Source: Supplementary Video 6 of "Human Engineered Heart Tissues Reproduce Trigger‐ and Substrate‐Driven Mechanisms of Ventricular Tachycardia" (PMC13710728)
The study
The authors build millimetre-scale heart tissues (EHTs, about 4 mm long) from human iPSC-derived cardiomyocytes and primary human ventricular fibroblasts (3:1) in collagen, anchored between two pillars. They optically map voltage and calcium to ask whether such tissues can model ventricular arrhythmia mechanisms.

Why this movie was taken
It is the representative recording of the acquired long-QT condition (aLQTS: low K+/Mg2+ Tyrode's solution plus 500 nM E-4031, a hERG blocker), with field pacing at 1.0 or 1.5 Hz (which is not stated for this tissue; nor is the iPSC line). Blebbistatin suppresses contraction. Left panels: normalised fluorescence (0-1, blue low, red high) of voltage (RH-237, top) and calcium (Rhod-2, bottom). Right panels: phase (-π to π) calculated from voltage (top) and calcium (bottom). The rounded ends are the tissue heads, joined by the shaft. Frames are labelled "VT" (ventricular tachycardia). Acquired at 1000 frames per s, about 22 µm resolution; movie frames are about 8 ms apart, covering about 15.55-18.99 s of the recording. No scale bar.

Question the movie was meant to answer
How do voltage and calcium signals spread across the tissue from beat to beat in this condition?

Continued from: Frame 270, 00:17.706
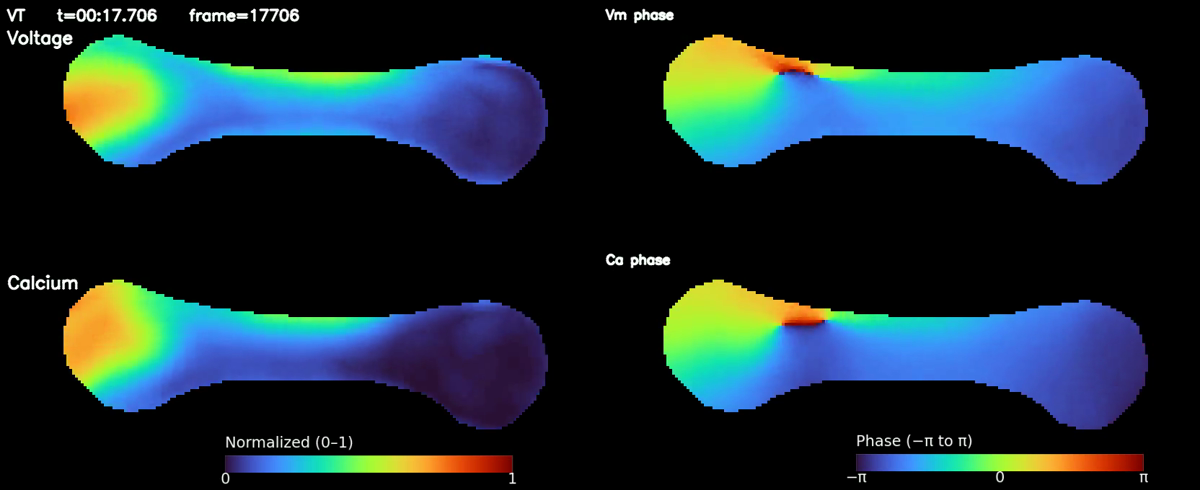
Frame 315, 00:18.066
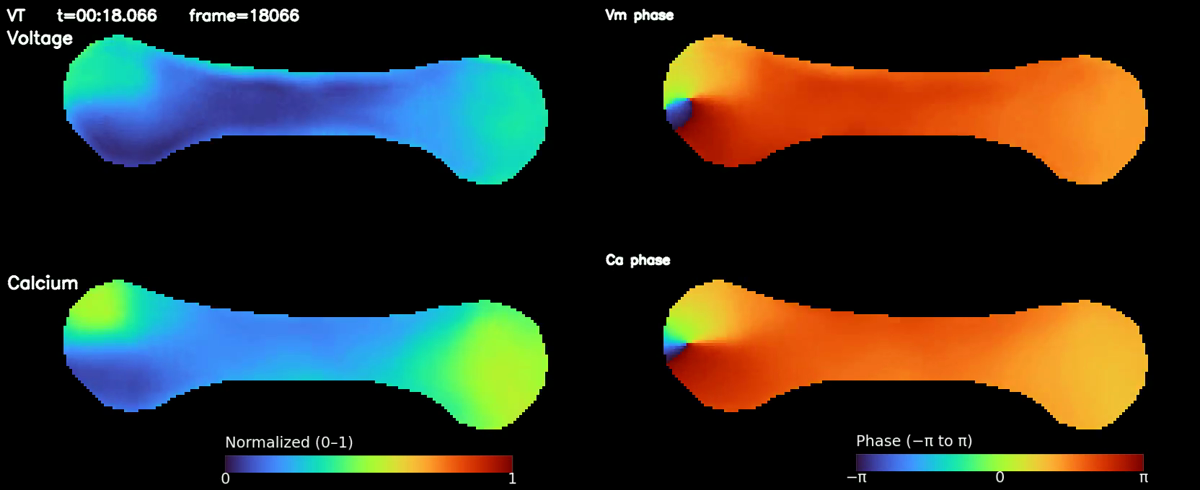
The faltering beat recovers and becomes a single circuit that excites the whole tissue. The origin-edge strip strengthens by 17.762 s, then activation crosses the shaft while the head wave joins it from the opposite side. My worry that this branch would fail was wrong. One convergence point has gone by 17.762 s, probably at the tissue edge, so the figure-of-eight gives way to one rotor.

The far head fills by 17.890 s, its front covering the last 0.7 mm at 1 cm/s or more. The strong peak probably reflects a longer rest, which lets sodium channels recover and the sarcoplasmic reticulum refill.

Activation also turns back through the shoulder into the first head's origin side, only about 370 ms after its last excitation, supporting sustained reentry. Such early re-excitation should find incompletely recovered myocytes: RH-237 fades from about 0.9 at the shoulder to 0.4-0.5 along the margin, with Rhod-2 outlasting it, while the opposite side stays near minimum. The remaining convergence drifts toward the outer edge in both signals. If it exits, the rotor should end; the weakening front may lack the current to keep turning.

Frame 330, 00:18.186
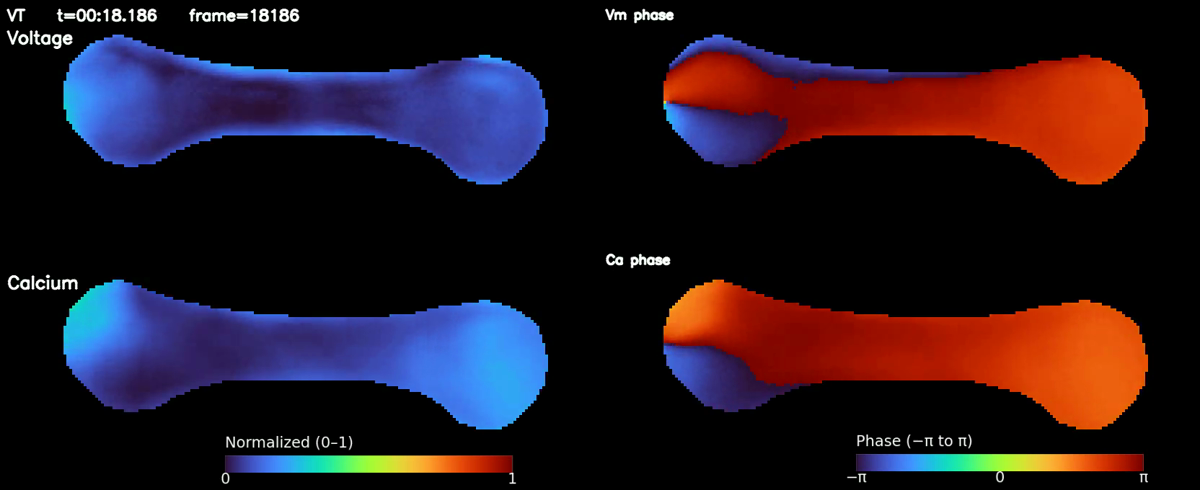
The tissue is falling quiet because the returning wave weakens as it creeps around the first head's outer rim and fails to re-excite the rest of that head. The voltage peak slides along the rim from the old origin side past the outermost end, about 0.3 mm in 80 ms, shrinking from about 0.36 to 0.26 and then 0.2; Rhod-2 shrinks with it, to about 0.1. Behind it, the origin side drops from about 0.35 to 0.1-0.2. The opposite half rises only faintly, to 0.1-0.2, and its Rhod-2 stays near minimum, so the last part is probably electrotonic spread or a subthreshold response rather than a conducted beat. Since that half had rested near its voltage minimum, too little current from the fading front seems likelier than simple refractoriness.

The remaining convergence reaches the outer edge in both voltage and calcium by about 18.15 s and leaves no clear rotor core inside the tissue. The phase boundaries now mark the trough wrapping from +π to -π, not wavebreak.

The far head repolarises evenly, with calcium lagging, and no afterdepolarisation spreads from it. The reentry has probably ended, although the lingering outer-end depolarisation could still slowly bring its recovered neighbours to threshold.

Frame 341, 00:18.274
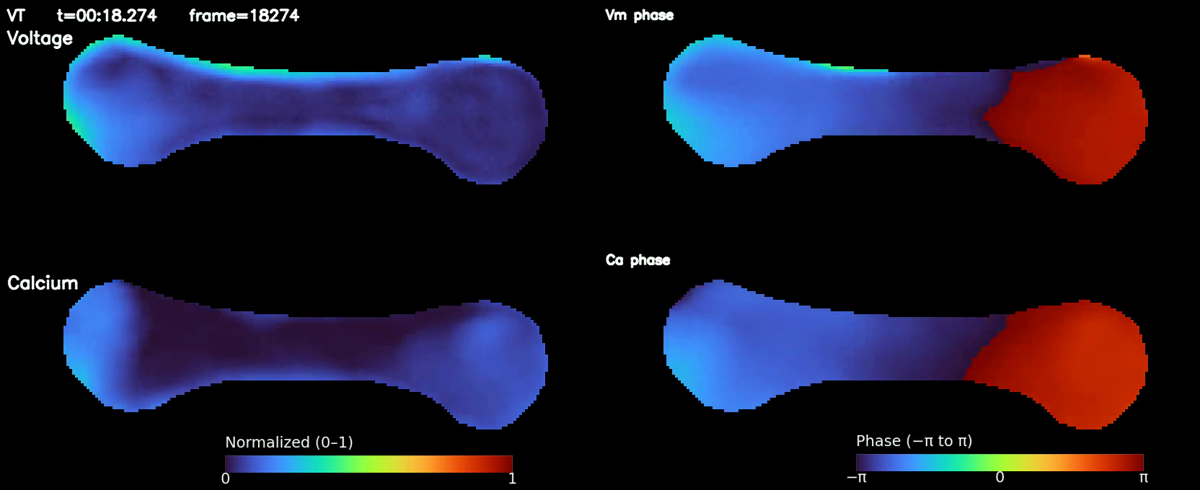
The quiet is not complete: myocytes at the outer end of the first head are slowly depolarising again, while the rest of the tissue finishes recovering. RH-237 along the outer rim opposite the origin climbs to about 0.3-0.4, grading to below 0.2 inside that half. Rhod-2 there now rises to about 0.2-0.25 as it falls on the origin side. Calcium entry or release has therefore begun, which weakens my purely electrotonic reading and favours the lingering depolarisation slowly bringing recovered neighbours toward threshold. An afterdepolarisation or automatic focus remains possible, and no steep front has left the head.

The thin voltage rise along the origin-side shaft edge has no matching calcium, so it is probably edge noise. Phase contours now progress smoothly down the shaft, without a rotor core, in step with the trough rather than a conducted beat. The far head reaches low voltage, with calcium still settling. If the outer end fires, excitable tissue lies ahead, but this would be reinitiation or a delayed continuation, not visible rotation.

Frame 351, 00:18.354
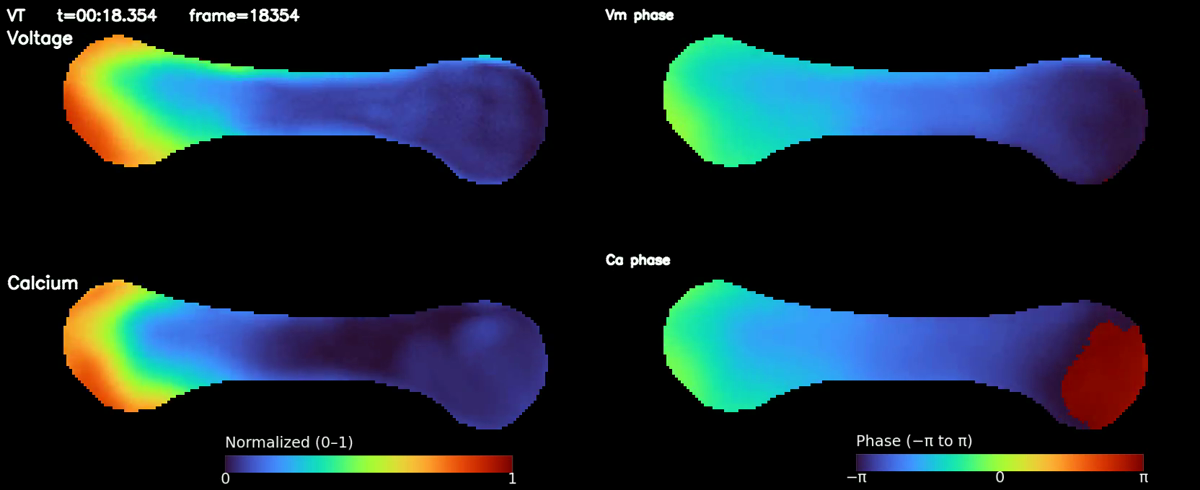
The lingering depolarisation has now brought its neighbours to threshold, so the first head fires a new beat from its outer end. RH-237 at the rim opposite the earlier origin climbs from about 0.45 to 0.85 in 80 ms. Rhod-2 rises almost in step, with no visible lead, so this sequence does not single out spontaneous calcium release as the trigger. The front spreads around the rim to the old origin margin (about 0.7) and toward the shaft at roughly 1 cm/s, leading along the side opposite that margin.

My reading that the tissue was falling quiet was therefore too strong: visible rotation ended, but its fading front probably handed over to this beat. An afterdepolarisation or automatic focus could look the same. Phase runs smoothly along the tissue without a convergence point, so this is a spreading wave, not a rotor.

Shaft voltage ahead rises to only 0.2-0.3, probably electrotonically. The far head stays near minimum and is likely excitable.

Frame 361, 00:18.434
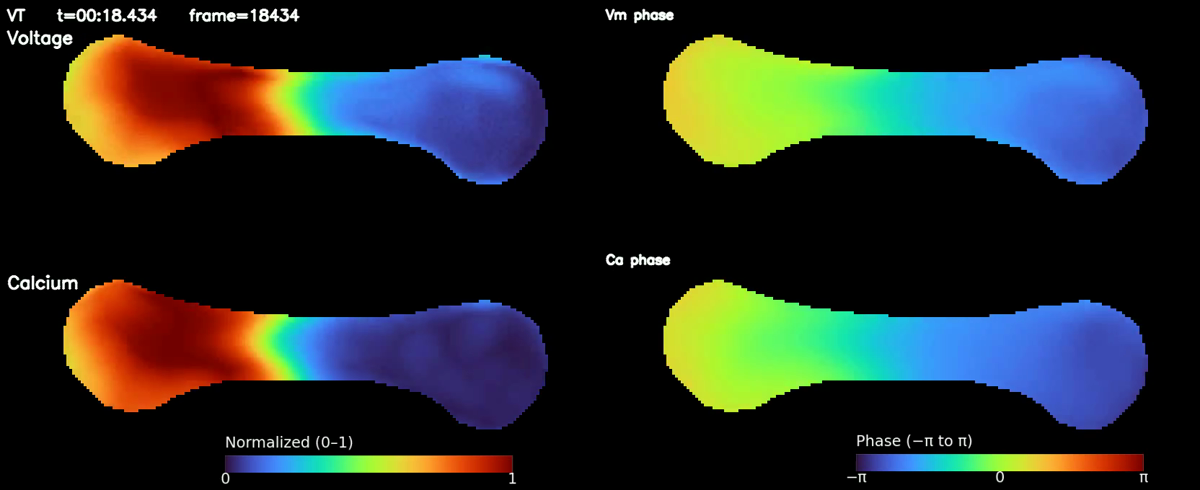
The new beat now excites the whole first head and enters the shaft without stalling, where the fourth beat had faltered. Activation ran ahead along both margins, leaving a late central notch that filled by about 18.41 s, so two arms merged at the shaft mouth. Together they probably supplied enough current for the resting shaft. RH-237 shows the margin opposite the old origin conducting at about 1.2 cm/s; the midline looks faster, partly because it filled from both sides.

Voltage near maximum and this speed probably reflect better sodium-channel recovery after a longer rest, suggesting that earlier slowness was partly rate-dependent rather than simply poor coupling. Rhod-2 follows the front by roughly 0.15 mm, or 10-15 ms, as expected of excitation-triggered release.

The outer end, which fired first, is already repolarising, and phase stays smooth without a rotor core. The far head's slight, patchy voltage rise has no calcium counterpart and lies too far ahead for much electrotonic spread, so drift or slow diastolic depolarisation is likelier than activation.

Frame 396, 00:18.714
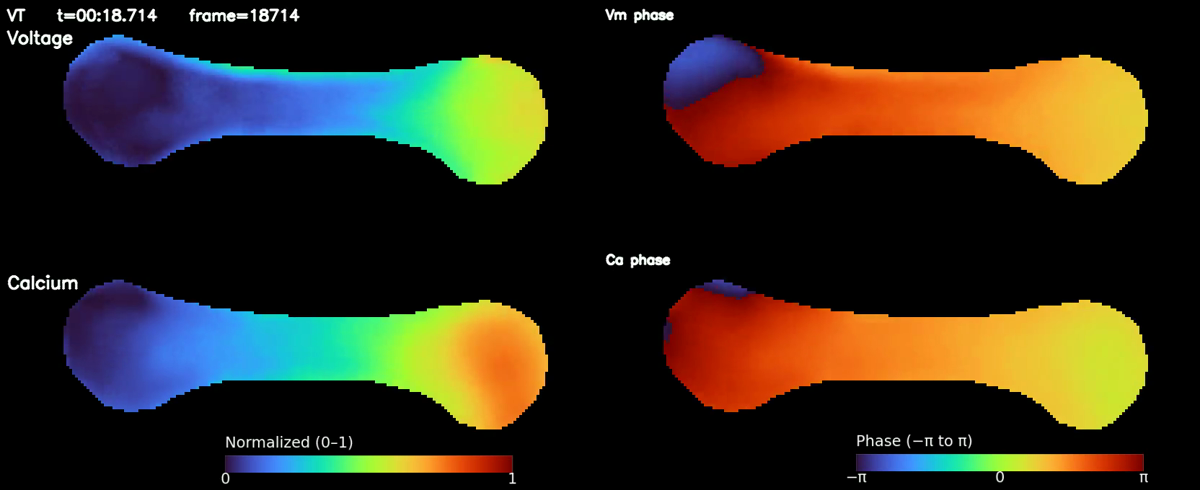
The merged beat now excites the whole tissue once and dies at its far end, with no visible return wave. RH-237 shows the front travelling at about 1.4 cm/s through the shaft and about 1 cm/s in the far head. The widening still slows it, as a source-sink mismatch would, but at both places it outpaces the first three beats, probably because its source is stronger and better rested. The front leads along the same far-head margin where I had noted a slight voltage rise, so real depolarisation there may have eased its entry. It then wraps around the remaining outer pocket, which fills by 18.618 s; with recovering muscle behind it, the wave has nowhere to go.

Recovery follows activation order, with no afterdepolarisation seen. Mid-shaft voltage falls to about 0.2 while Rhod-2 remains near 0.4, consistent with slower calcium removal.

The first head is near minimum. A faint voltage rise at its rim lacks a calcium counterpart, and the phase boundary there probably marks the trough. It has probably recovered excitability, but no new beat is yet evident.

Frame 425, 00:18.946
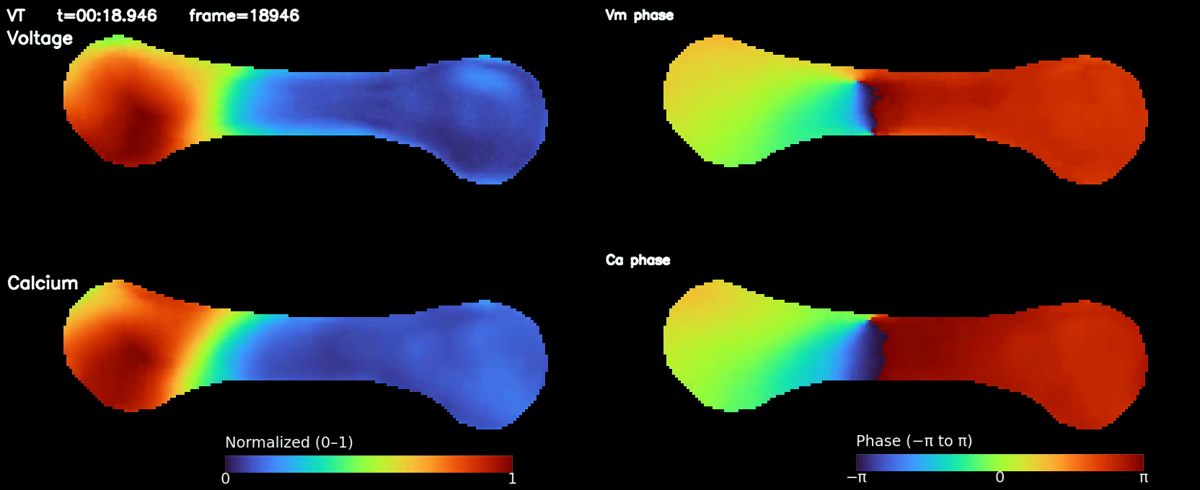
The faint rim rise I discounted was the start of another beat. Myocytes along one side margin of the first head depolarise clearly by 18.794 s, and the front sweeps obliquely across the head to its other side, now turning square at the shaft mouth.

This head last fired about 480 ms earlier, so the roughly 2 Hz rhythm survives the loss of visible rotation. RH-237 rises slightly before Rhod-2 at the rim, which gives no support to spontaneous calcium release here. The shaft is recovering and shows no returning wave with matching calcium, so a focus or a small or hidden circuit seems likelier than a whole-tissue loop.

The front starts near 0.5 cm/s, then exceeds 1 cm/s, probably as more active myocytes supply current. The starting margin is already repolarising, so action potentials remain brief.

Phase contours converge at the shaft edge in both signals, but without a return limb this is not reentry. The far head has recovered without an afterdepolarisation and is probably excitable.

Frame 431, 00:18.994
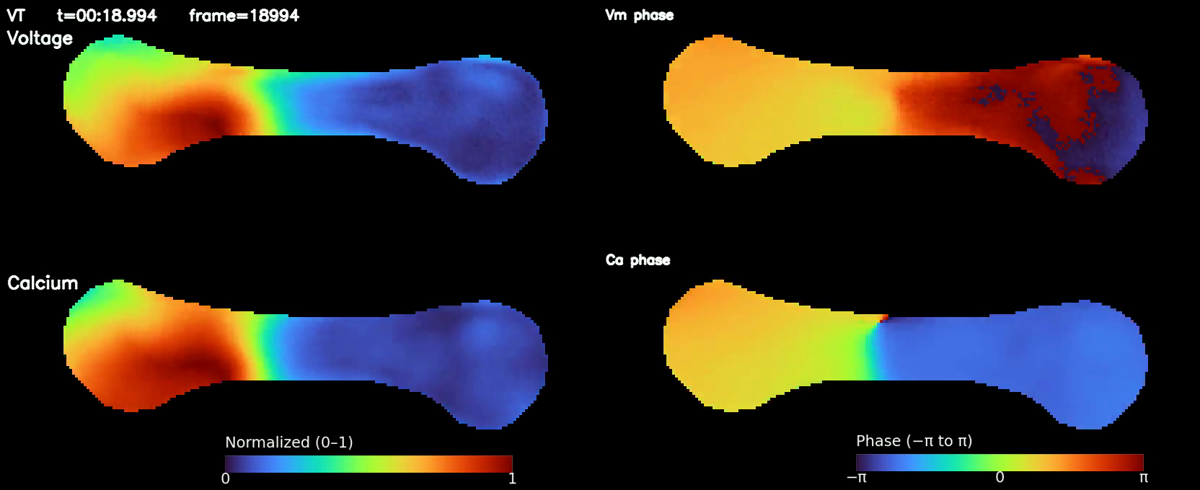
The latest beat from the first head has entered the shaft, and recovery is already chasing it. RH-237 shows a nearly square front advancing steadily by about 0.3-0.4 mm in 48 ms, or roughly 0.7 cm/s. That is slower than across the head, but peak voltage behind it stays high, so it has not stalled as the fourth beat did. The previous beat left this shaft only shortly before, so incomplete sodium-channel recovery could explain the slowing.

Myocytes at the starting margin fall below half of maximum voltage, about 200 ms after firing, with Rhod-2 declining behind them. Excitation persists mainly on the opposite side of the shaft mouth, so recovery again follows activation order.

The far head remains resting, with calcium settling. Its near-simultaneous calcium-phase jump is not activation and may be an end-of-recording artefact; losing the voltage-phase convergence further weakens any rotor reading. The movie ends before showing whether this beat crosses, with no early afterdepolarisation visible.

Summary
Coupled iPSC-derived cardiomyocytes carry depolarisation from one head through the shaft to the other, and calcium release follows within about 15 ms. Conduction is slow, mostly 0.6-1.4 cm/s if the tissue is 4 mm long, and action potentials are brief. A head can therefore recover while the other is still activating, as at 15.554 and 16.450 s. From 15.62 s, beats began at one margin of the first head and accelerated: the origin's cycle shortened from about 530 to 490, 475, 420 and 370 ms, the last two being reentrant returns. As it did, that head's peak and upstroke fell and conduction at the shaft mouth slowed, with a lasting delay at the origin-side shoulder. The first three beats crossed. The fourth stalled at the shaft mouth (17.35-17.48 s), turned back and re-excited its own head (17.594 s), with paired phase singularities in voltage and calcium. One singularity was gone by 17.76 s, leaving a single circuit that activated the far head by 17.89 s. The other exited near 18.15 s as a weakening wave crept around the outer rim. A lingering depolarisation at the first head's outer end (18.274 s) then grew into a merged beat that crossed the tissue faster. Another beat began by 18.79 s and was entering the shaft at the end.

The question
The movie answers this partly. It shows the spread clearly: voltage and calcium travel together as slow, mostly head-to-head waves that slow as the rhythm accelerates, until local block and transient reentry interrupt them and conduction partly recovers. Frame 16.450 shows a front followed by recovery, 17.594 the turn-back with wavebreak, 18.274 the lull without a rotor core, and 18.994 renewed orderly spread. The mechanism is less clear. Reentry is well supported from about 17.48 to 18.07 s, and a pivot point sat at the shoulder through most of the time from 16.77 s, but a focus or hidden circuit could drive the earlier and later beats. No early afterdepolarisation was evident. The paper's field-paced control movie shows both heads and the shaft firing within about 10 ms at a fixed 1 Hz, so the shifting, roughly 2 Hz rhythm here argues against simple one-to-one pacing, though stimulus times are not shown. One recording per condition cannot separate the drug, the ions and tissue differences.

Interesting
1. Action potentials last about 150-200 ms at half height despite hERG block, and the depolarised stretch is only about 2 mm. Slow conduction and brief action potentials could together let reentry fit a millimetre-scale tissue. I am confident of the pattern, less of its cause. hERG block can depolarise resting iPSC-derived myocytes (PMC3396384), which would slow conduction by inactivating sodium channels. Mapping the same tissue at several rates, before and after E-4031, with absolute membrane potential, would test it.

2. The shaft mouth blocked a weak, rate-depressed beat although the shaft was near minimum voltage, while a strong merged beat passed at 18.43 s after a longer rest. This suggests source-sink mismatch exposed by acceleration, with moderate confidence; delayed excitability remains possible. Varying shaft width and stimulus timing, or modelling the geometry, could separate them.

3. The late-firing shoulder reached further back toward the origin with each cycle: midway, its voltage was about 0.2 of maximum before the third beat, 0.3 before the fourth and nearly 0.5 at the turn-back. A focal rhythm may have grown into a circuit. Confidence is moderate, because electrotonic spread could look similar. Timed point stimuli to reset or entrain the rhythm, or cutting the shoulder, would test this. Calcium did not clearly lead voltage inside the origin margin, so spontaneous release is not specially supported.

